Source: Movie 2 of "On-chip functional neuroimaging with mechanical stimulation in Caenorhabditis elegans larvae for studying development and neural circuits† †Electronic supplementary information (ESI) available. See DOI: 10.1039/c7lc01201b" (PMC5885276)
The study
The authors build microfluidic chips in which pressure-driven PDMS membranes press on a small region of a living C. elegans larva held, without glue, in a narrow channel, while touch neurons are imaged.

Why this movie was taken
It records PVD, a harsh touch receptor neuron, in an L2 larva 21-22 h after hatching at 20 °C. PVD expresses GCaMP6 (green, brighter when calcium rises) and a red reference protein (called RFP; the listed strain carries mCherry). Left: the same worm in green and red, in false colour; the white outline is the tracked neuron. Right: green/red ratio change from baseline (ΔR/Ro) over 0-30 s; the whole curve is drawn throughout, with a gap at about 9-13 s, and the red circle marks current time. A 1 s posterior stimulus at 45 psi is given at 10 s. 5x playback; no scale bar.

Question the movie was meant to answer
Does calcium in PVD change with a strong posterior press at this stage, and if so, how and when?

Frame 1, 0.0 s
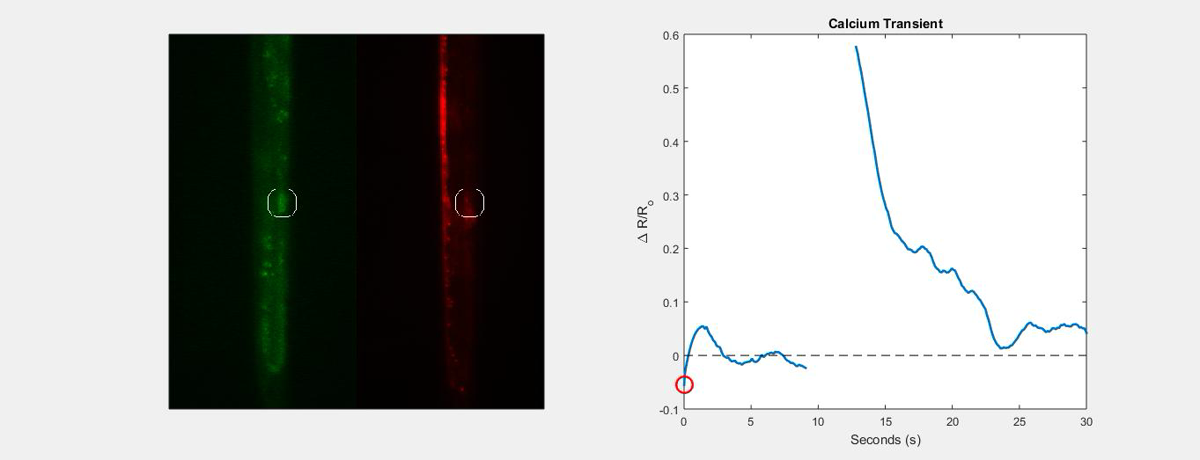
PVD is a pair of harsh-touch neurons, one on each side of the body, born after hatching. At this L2 age, other work shows PVD just beginning to build the dendrites that later branch into a body-wide arbor under the skin. In older animals, a hard press is thought to open mechanosensitive channels, including DEG/ENaC subunits such as MEC-10. The resulting depolarization lets calcium in, and PVD signals through the ventral cord to interneurons that drive escape. The experiment asks whether this young neuron, with so little dendrite, can already turn a strong posterior press into a calcium rise.

The press is still 10 s away, and PVD appears to be at rest: its outlined cell body carries only modest GCaMP6 and faint RFP signal, and the ratio sits at about -0.05, close to baseline. The pre-stimulus curve wanders between about -0.06 and +0.05, so changes of that size cannot be read as a touch response. Scattered granules along the body are probably gut autofluorescence. The much brighter RFP-channel line along one body edge lies outside the tracked cell, and its identity is uncertain. The ratio corrects for some movement and focus changes, but the plotted gap at 9-13 s will hide the response's onset.

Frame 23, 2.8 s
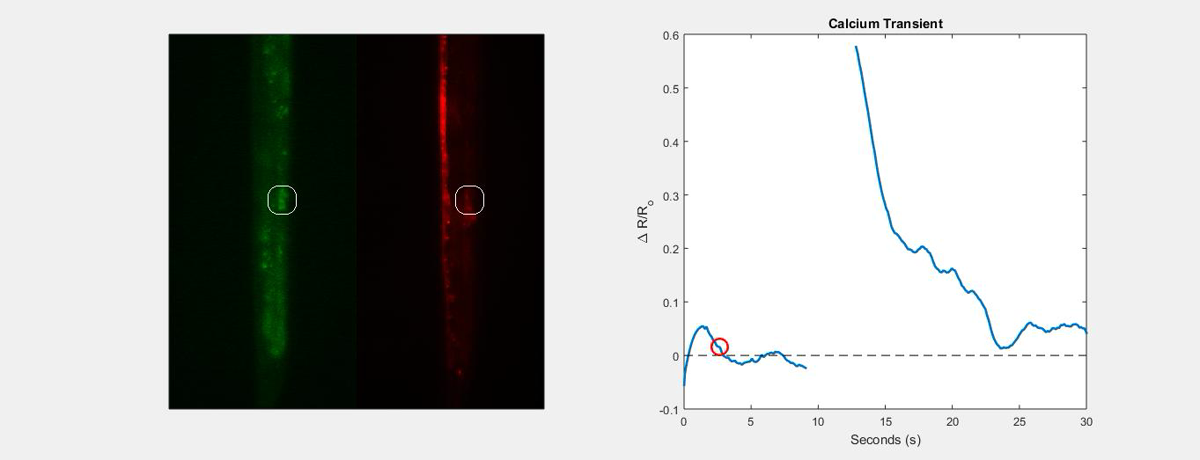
PVD shows a small, brief swing in its calcium ratio well before any press: ΔR/Ro climbs from about -0.05 to +0.05 by roughly 1.4 s, then slips back to about +0.015. GCaMP6 signal in the cell body looks slightly stronger near that peak, but the change is only a small fraction of the later transient. It may be a spontaneous calcium fluctuation, a response to the imaging light switching on, or residual error from movement and curve smoothing.

The unglued larva is also moving. The nearer body end, probably the tail, draws gradually toward PVD while the cell body hardly shifts, so body-wall muscle behind the neuron is probably shortening the body. Other work shows PVD also senses body posture, so this could contribute. However, the ratio falls while the body stays shortened, so it does not simply track the shortening.

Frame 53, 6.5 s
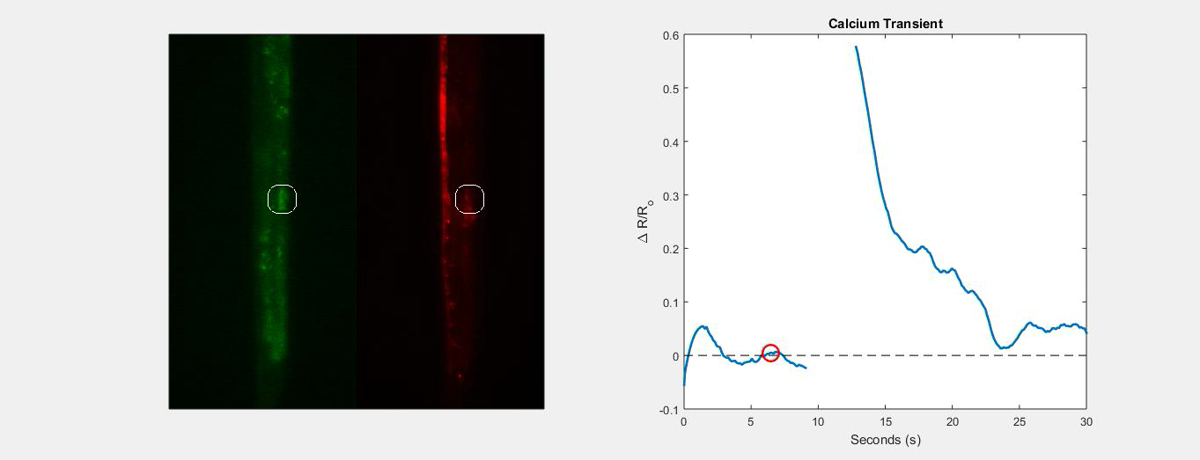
PVD holds its calcium near rest: after the small early swing, ΔR/Ro dips to about -0.015 near 4.3 s and drifts back to about +0.005 by 6.5 s. GCaMP6 and RFP both dim by roughly a tenth toward that dip and then recover, so a slight focus change explains it better than a calcium fall, and there is no sign of a discrete calcium event. Resting calcium in neurons is generally kept low by membrane and ER pumps balancing a small leak, and that balance probably holds here. The early swing did not recur, which makes it look less like regular spontaneous activity, though the window is short.

The larva keeps moving against the channel walls. The stretch between PVD and the tail tip shortens by a further 3% or so until about 4.1 s, then lengthens by about 5% by 6.2 s, probably as body-wall muscle contracts and relaxes. PVD shows no calcium rise with either movement, so wall contact and small posture changes are probably below its high force threshold, or its channels have already adapted to them. This gives the coming press a fairly quiet baseline.

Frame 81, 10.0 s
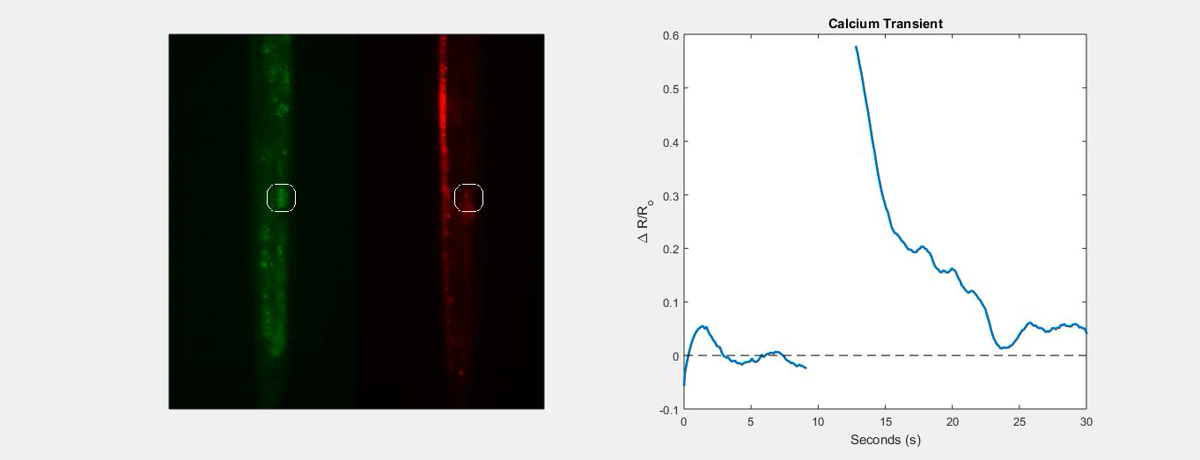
PVD enters the press with calcium still at rest, and no response is visible yet. ΔR/Ro slips from about +0.005 near 7 s to about -0.02 by 9 s, a drift within the earlier wander, so there is no sign of calcium building up before the stimulus. Whatever caused the swing at the start has not returned, so a later rise is less likely to be spontaneous activity.

The ratio is not plotted from about 9.1 s, so calcium just before the press can only be judged from the images. The cell body's GCaMP6 stays at its resting level and RFP is steady. The tail end twitches a little toward PVD from about 8.9 to 9.4 s and mostly slips back by 9.9 s, shortening the stretch between them by at most 3% without moving PVD, so this is probably a small muscle contraction. The tissue stays sharp and the stimulus label is still off, so the membrane has not yet visibly begun to push. A dim cell at this instant is therefore simply a resting cell.

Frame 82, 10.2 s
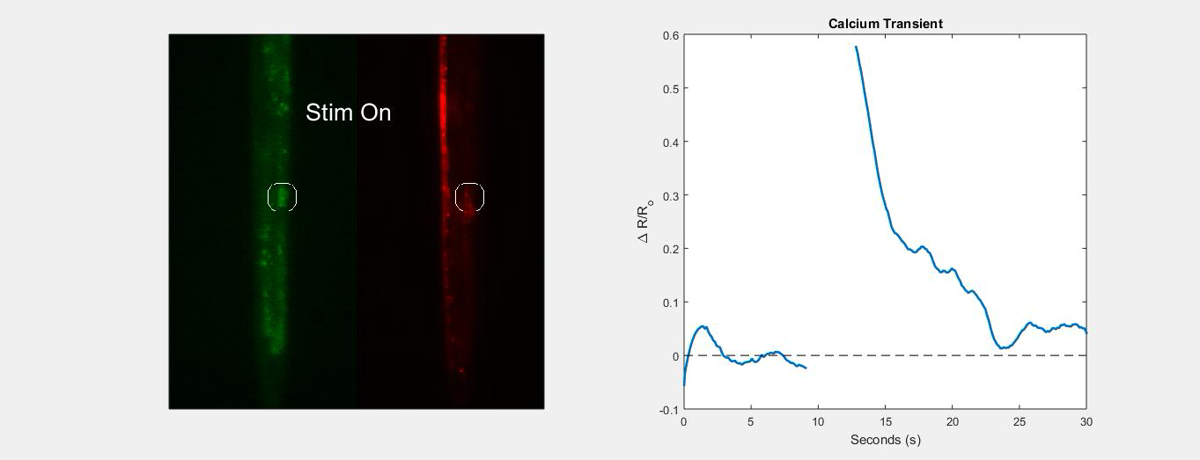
The press has now been switched on, as the stimulus label shows, but PVD gives no clear calcium response in its first 0.2 s. GCaMP6 in the cell body looks at most marginally stronger, no more than frame-to-frame flicker, and RFP is essentially unchanged. The cell body and neighbouring gut granules keep almost the same positions, so little of the force has visibly reached this stretch of the body. The membrane may still be filling, or may be pressing on tissue away from the cell body.

In other C. elegans touch neurons, mechanosensitive currents begin within milliseconds of indentation. If force has already reached PVD's processes, channels could therefore be open, with calcium entry and GCaMP6 brightening still to follow. The frames cannot separate that from a press that has not yet arrived, and the ratio remains unplotted here.

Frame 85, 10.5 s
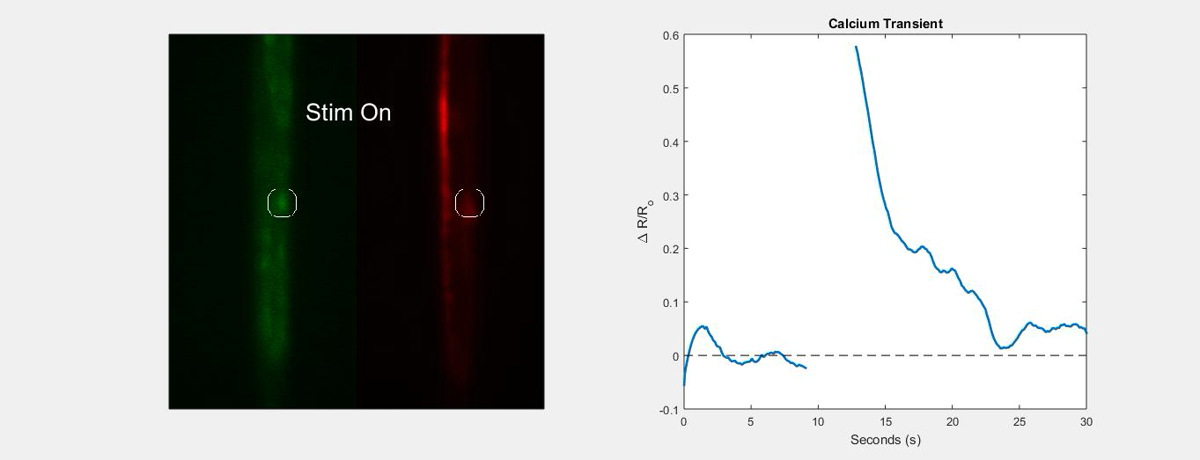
The press now reaches PVD's part of the body. For the first few tenths of a second after the stimulus label the tissue stayed sharp and only drifted slightly headward, then between about 10.4 and 10.5 s the cell body, gut granules and bright body-edge line all blurred together and moved toward the probable tail end. Such an abrupt change along the whole visible body suggests that the membrane pushed the larva out of the focal plane, rather than muscle contracting. The delay favours the earlier idea that the force had not yet arrived.

The gut headward of PVD moves most, PVD by about a quarter of the outline's width, and the gut behind it least. This gradient suggests that the push comes from the headward side and is compressing the tissue ahead of PVD, although blur limits the measurement. PVD's processes are therefore probably being strained now, directly or through skin and pressurized body fluid, and mechanosensitive channels could be opening. Calcium itself cannot be judged: GCaMP6 and RFP both spread into haze, so the softer cell-body signal is not evidence of a calcium fall.

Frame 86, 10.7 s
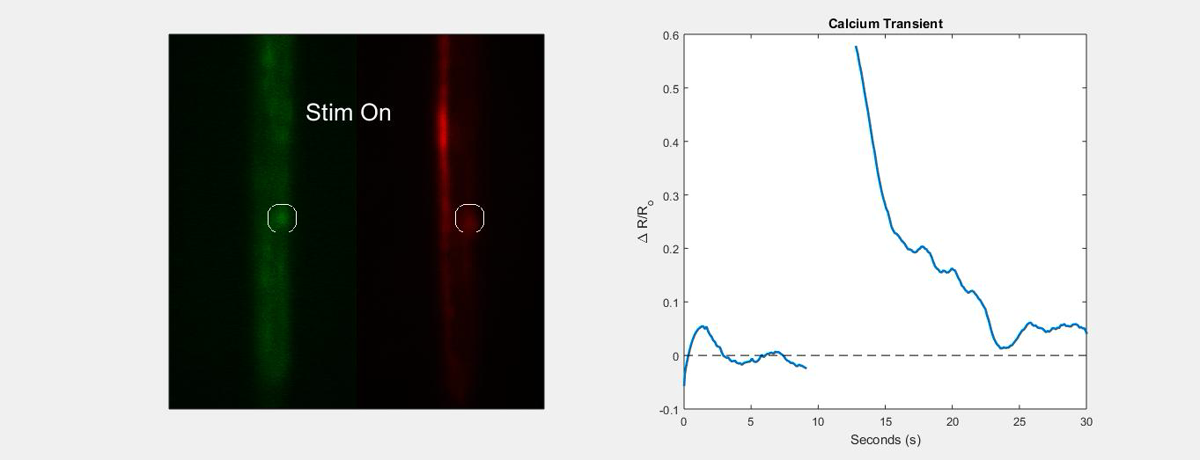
PVD is now being carried along as the press pushes the larva through the channel. Between 10.5 and 10.7 s the cell body, the bright body-edge line and the gut behind PVD all move tailward by about half the width of the tracking outline. This part of the unglued body is therefore mostly sliding. The gut just headward of PVD travels about a quarter farther than the neuron, so the internal tissue between them is squeezed shorter, by several percent. That fits a membrane pressing headward of PVD, driving gut and body fluid tailward and the whole body along with them. An escape is less likely, because posterior touch normally makes worms move forward, opposite to this slide if the tail is correctly identified.

PVD's processes on the headward side could be strained where tissue is compressed, opening channels there. GCaMP6 and RFP in the cell body are both at their haziest now, so no calcium rise can be claimed yet.

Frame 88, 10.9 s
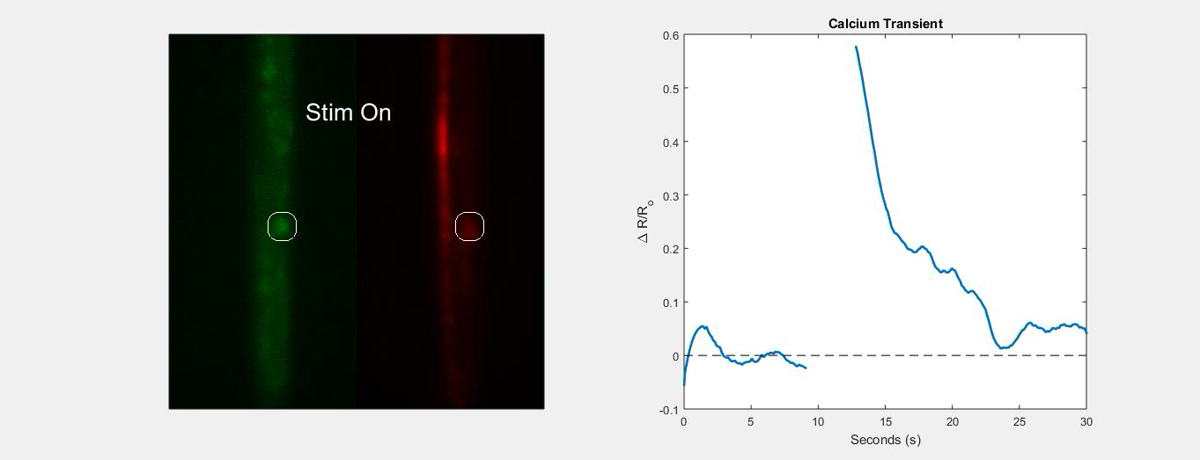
PVD may be starting to load with calcium, though the evidence is still weak. Its GCaMP6 spot brightens by roughly a tenth above the surrounding haze between 10.7 and 10.9 s, while its RFP hardly changes. The gut granules and body-edge line stay just as blurred over this interval, so a general return toward focus is a poor explanation. A change in the depth of PVD alone could still contribute. A real rise would fit the timing, because a few tenths of a second have passed since force arrived, enough for channels to open, calcium to accumulate and GCaMP6 to begin binding it.

The cell body and body-edge line still slide tailward together, but in smaller steps, so the larva is probably nearing a new balance between membrane pressure and channel-wall friction. PVD would then be under a steadier load. If its channels adapt quickly, as those of gentle-touch neurons do, most of their current may already have flowed during the abrupt onset.

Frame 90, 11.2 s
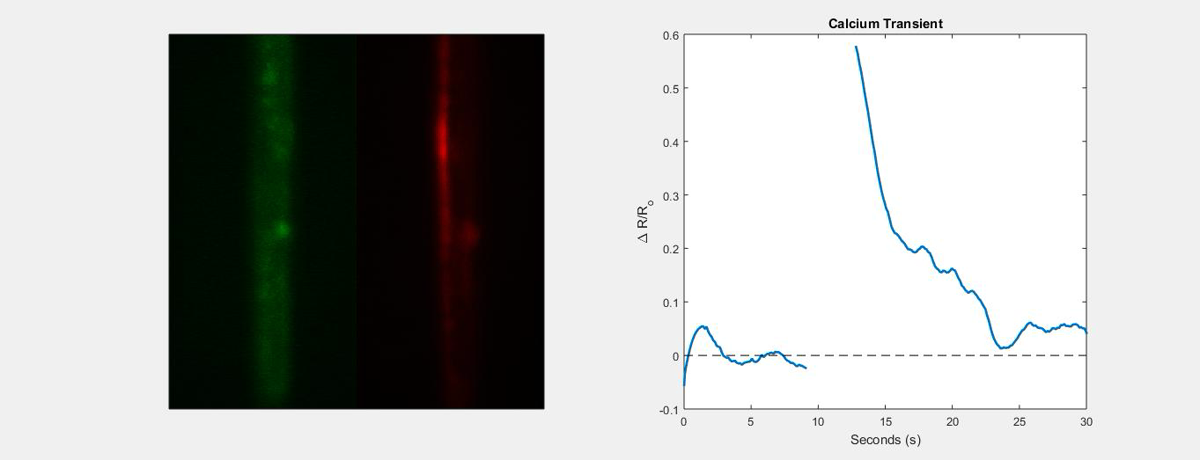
PVD's calcium is probably rising while the membrane is still pressing. The stimulus label goes off between 11.0 and 11.2 s, but the tissue remains as blurred and as far displaced as before, so the load has not yet been lifted. Under these steady optical conditions GCaMP6 in the cell body keeps brightening, to roughly 30% above its value at 10.7 s relative to the surrounding haze, and becomes more compact. RFP does not brighten, and gut granules are no sharper, so refocusing of the whole tissue does not explain the gain. PVD itself could have shifted in depth, so the reading stays provisional while the ratio is unplotted. The missing outline means tracking is not displayed here, not that the neuron has gone quiet.

The cell body creeps only slightly farther tailward and has not sprung back. Membrane release may lag the label, as its arrival did, or wall friction may be holding the unglued larva in place. In gentle-touch neurons, mechanosensitive currents flow at both onset and release of indentation. If PVD's channels behave similarly, unloading could add a second pulse of depolarization to the calcium entry begun during the press.

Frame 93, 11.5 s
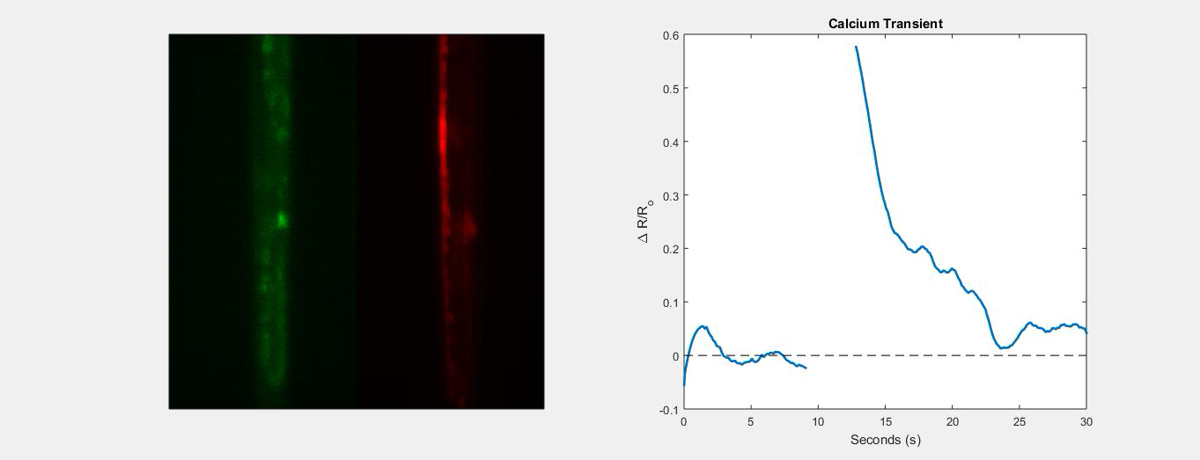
PVD is now unloaded: the press lets go of the body between about 11.4 and 11.5 s, some tenths of a second after its label went off. The cell body barely moved until then, but in one step it jumps back headward while the gut granules and body-edge line sharpen. This abrupt rebound with refocusing mirrors the onset, so it favours the earlier idea of a lagging membrane over wall friction holding the larva in place, and passive recoil over muscle-driven escape.

Before the release, GCaMP6 went on brightening while RFP stayed flat. By 11.4 s the spot was already slightly brighter than the sharp resting cell had been, even though the tissue was still blurred. This strengthens the sign that calcium rose during the press. At the release step GCaMP6 jumps by about half and RFP by about a fifth. Refocusing accounts for part of that jump, so it should not be read as a sudden calcium pulse. An added burst of channel opening at release is possible, but its effect on GCaMP6 would probably only be beginning.

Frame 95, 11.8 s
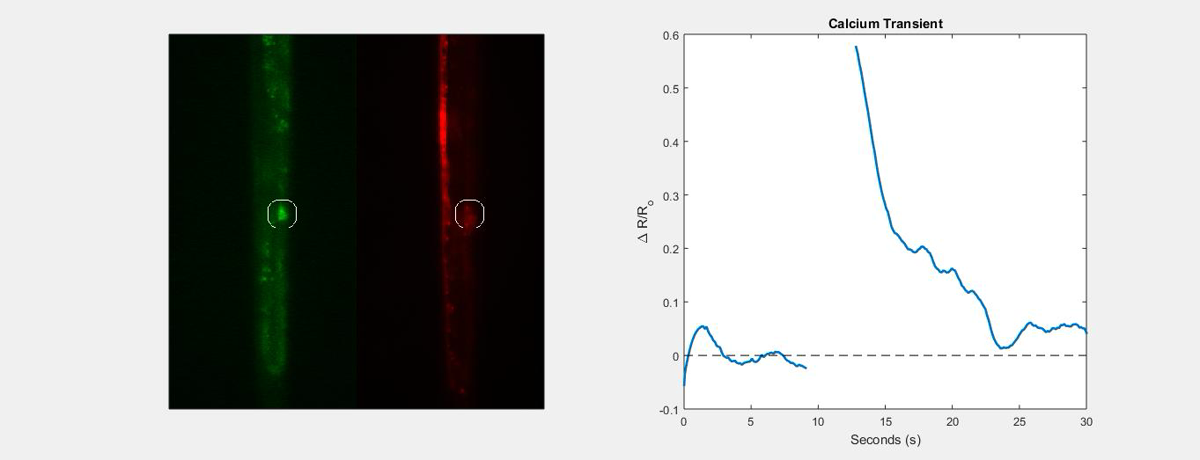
PVD very probably holds raised calcium, and its GCaMP6 is still brightening. The spot gains roughly another tenth between 11.5 and 11.8 s and is now nearly twice as bright above background as before the press, while RFP within the outline is higher by only about a fifth. RFP does not fade over this interval: it rises a little as the tissue sharpens. The caution is that the view of the cell has changed. Its GCaMP6 spot is shorter and more compact than before the press, and a rounder RFP-positive patch just tailward of it now lies more inside the outline. That patch could be part of PVD or a neighbouring cell, and it complicates the reference. The ratio remains unplotted, so the size and peak cannot be read from it.

The larva keeps recoiling headward in shrinking steps, as expected for elastic tissue settling after the membrane lets go. The tail end moves somewhat farther than PVD, so the stretch between them probably shortens a little, by recoil or muscle contraction. The continued GCaMP6 gain could reflect lingering entry through voltage-gated channels, the sensor's own lag in binding calcium, or the last of the refocusing.

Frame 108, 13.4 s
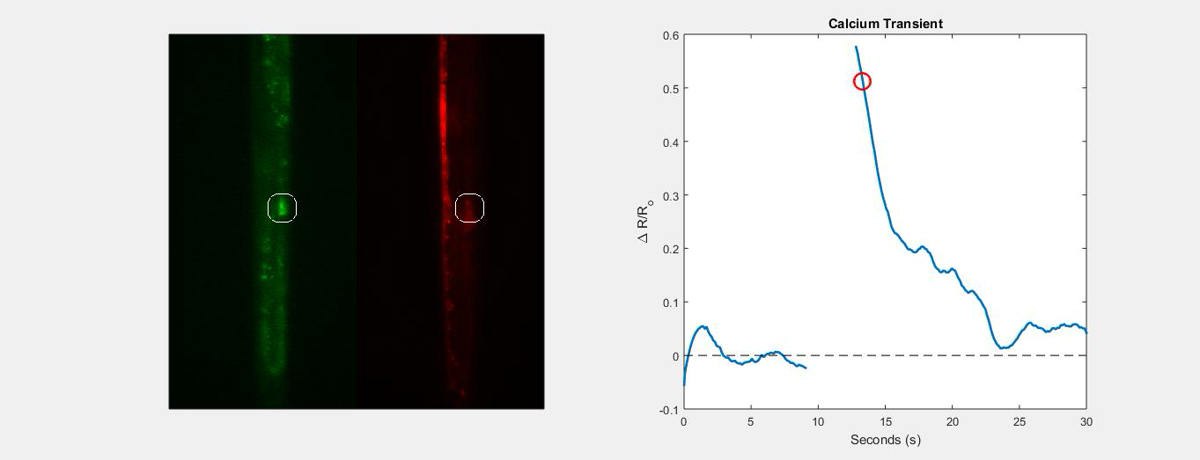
PVD has responded to the press: GCaMP6 in the cell body climbs to its highest level at about 12.2 s, stays near it until about 12.7 s, then dims. At its height the spot is roughly twice as bright above background as before the press. When the ratio plot resumes near 12.8 s, ΔR/Ro stands at about 0.58, roughly ten times the pre-stimulus wander. The tissue is sharp again, so blur is a poor explanation for so large a change. RFP within the outline is also raised, but by a much smaller fraction. This supports the earlier signs of calcium entry and suggests that the young neuron can already report a hard press.

The ratio is already falling, to about 0.51 by 13.3 s, so the plotted peak lies in the gap although the images show roughly when GCaMP6 turned over. GCaMP6 and RFP dim together here, GCaMP6 by more, so part of this fall is probably optical. With the load gone, channels have probably mostly closed, and pumps, Na⁺/Ca²⁺ exchangers and ER uptake now outpace entry. PVD creeps headward while the tail tip slips slightly tailward, lengthening the stretch between them by about 4%.

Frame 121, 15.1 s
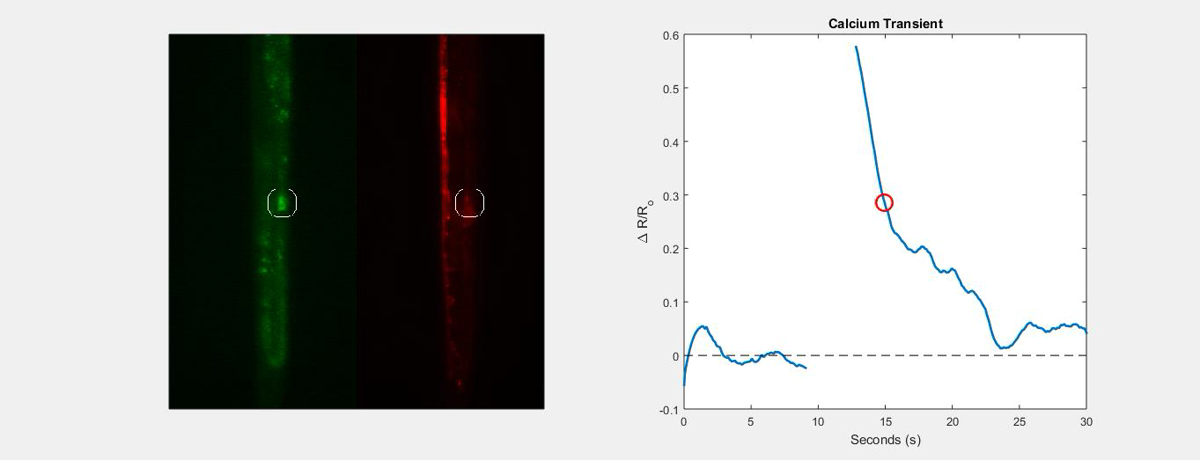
PVD is probably clearing the calcium it took up during the press: ΔR/Ro nearly halves in 1.7 s, from about 0.51 to 0.285. The cell body's GCaMP6 dims less than that suggests, by under a tenth, and RFP dips and then recovers. With no sign of a renewed rise, extrusion and ER uptake are probably still winning, but the plotted slope should not be read as a pure clearance rate.

The ratio falls near 0.14-0.16 per second until about 14.5 s, then slows to roughly 0.1. A simple first-order clearance would slow from the start. The straight early stretch may mean that calcium entry was still tapering, that pumps were near their limit, or that GCaMP6's nonlinear response, curve smoothing or the shifting RFP reference reshaped the decay.

The tail tip slips briefly tailward near 14.5 s, then draws headward. Over the whole interval it moves about twice as far as PVD, shortening the stretch between them by about 3%, through late tissue relaxation or slow muscle movement. The ratio remains about five times the resting wander, so recovery is incomplete.

